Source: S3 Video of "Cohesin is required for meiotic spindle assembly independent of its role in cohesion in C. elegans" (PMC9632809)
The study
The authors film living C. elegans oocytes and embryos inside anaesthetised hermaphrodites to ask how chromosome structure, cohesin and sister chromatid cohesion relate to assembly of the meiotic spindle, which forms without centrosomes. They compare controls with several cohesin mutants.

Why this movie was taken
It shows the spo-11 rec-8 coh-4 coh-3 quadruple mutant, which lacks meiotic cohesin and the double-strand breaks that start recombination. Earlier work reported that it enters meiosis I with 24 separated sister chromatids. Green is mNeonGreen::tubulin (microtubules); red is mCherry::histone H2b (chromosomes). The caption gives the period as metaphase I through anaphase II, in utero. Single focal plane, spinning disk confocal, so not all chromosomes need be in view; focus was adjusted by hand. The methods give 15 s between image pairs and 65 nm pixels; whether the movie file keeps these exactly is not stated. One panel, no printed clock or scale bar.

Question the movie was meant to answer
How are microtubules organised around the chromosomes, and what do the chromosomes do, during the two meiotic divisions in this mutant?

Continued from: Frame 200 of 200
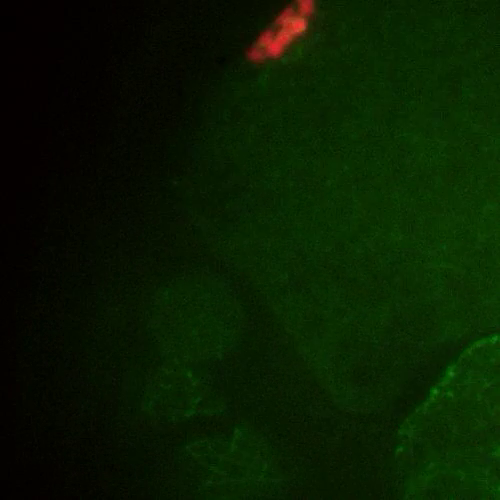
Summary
The oocyte nucleates microtubules around chromatin without centrosomes; motors and crosslinkers normally sort them into two poles. Here nucleation works, but sorting fails in both divisions. Times assume 15 s per frame. From 0 to about 10 min, a roughly round, crisscrossed mass, about 8 µm across if the stated pixel size holds, surrounds scattered, compact H2b bodies, consistent with the separated chromatids known from earlier work. By 14.5 min the mass has contracted against the cortex, which probably marks anaphase-promoting complex activation. Tubulin then falls and the chromatids form a band along the cortex; the surface deforms transiently (about 17.5 to 21.5 min), but no furrow visibly encloses chromatids. The chromatids loosen from about 22.5 min and microtubules regrow from about 25 min, giving a second apolar mass by about 28 min. This begins to tighten at about 36 min, contracts sharply from 37 to 40 min, and the chromatids flatten into one band that persists to the end, near 50 min. The cell cycle therefore appears to advance without a bipolar spindle, visible segregation or a visible polar body.

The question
The movie answers this partly: clearly for microtubule organisation, less so for chromatid fate. Microtubules form apolar masses in both divisions (frames 1–42 and 112–149), without lasting poles or a metaphase plate. Chromatids stay dispersed within them, then crowd together as each mass contracts (frames 59 and 156), and form undivided cortical bands (frames 69–88 and 181–200). About ten H2b bodies are in view in a typical frame of either division, so no halving is visible after anaphase I. One focal plane cannot count all 24 chromatids or exclude segregation in depth. The companion movies sharpen the contrast: the control builds bipolar spindles and keeps dense tubulin between two departing sets, and rec-8 and spo-11 rec-8 oocytes also separate two sets in anaphase I. Missing breaks, or missing REC-8 alone, therefore do not explain the meiosis I failure. That points to the further loss of COH-3/4, but each genotype is represented by one movie, and none shows whether cohesin itself or the paired chromatids it creates is what matters.

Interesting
1. Both masses contract and reach or press against the cortex without poles (frames 42–59 and 149–156), and their tubulin then fades instead of forming the dense central array of the control. Contraction may therefore not need bipolarity, whereas a central array may. I am fairly confident of the contraction, less of its cause. Depleting anaphase-promoting complex subunits or dynein, with volumetric imaging, would test it.

2. The chromatids loosen around frames 90–98, before tubulin clearly recovers (frames 99–101). Loss of the contracted network may release them, with regrowth separating them further. Confidence is moderate: the order is clear in this plane, but rotation or focus could mimic loosening. Fast z-stacks tracking each chromatid, with tubulin intensity measured alongside, would establish it.

3. The cortex deforms transiently after the first contraction (frames 70–86) but shows no comparable broad deformation after the second. Shallow ingressions are normal in anaphase I (PMC10569601), so actomyosin may activate on time yet fail to close a furrow. Lack of poles alone need not explain that: klp-18 oocytes often extrude chromosomes without bipolar spindles, whereas cls-2 oocytes, with disorganised spindles and clustered chromosomes, often fail (PMC7571700). Confidence is low, since uterine pressure could bend the cell. Imaging CLS-2, myosin and plasma membrane, including in oocytes outside the uterus, would distinguish these and reveal any polar body.

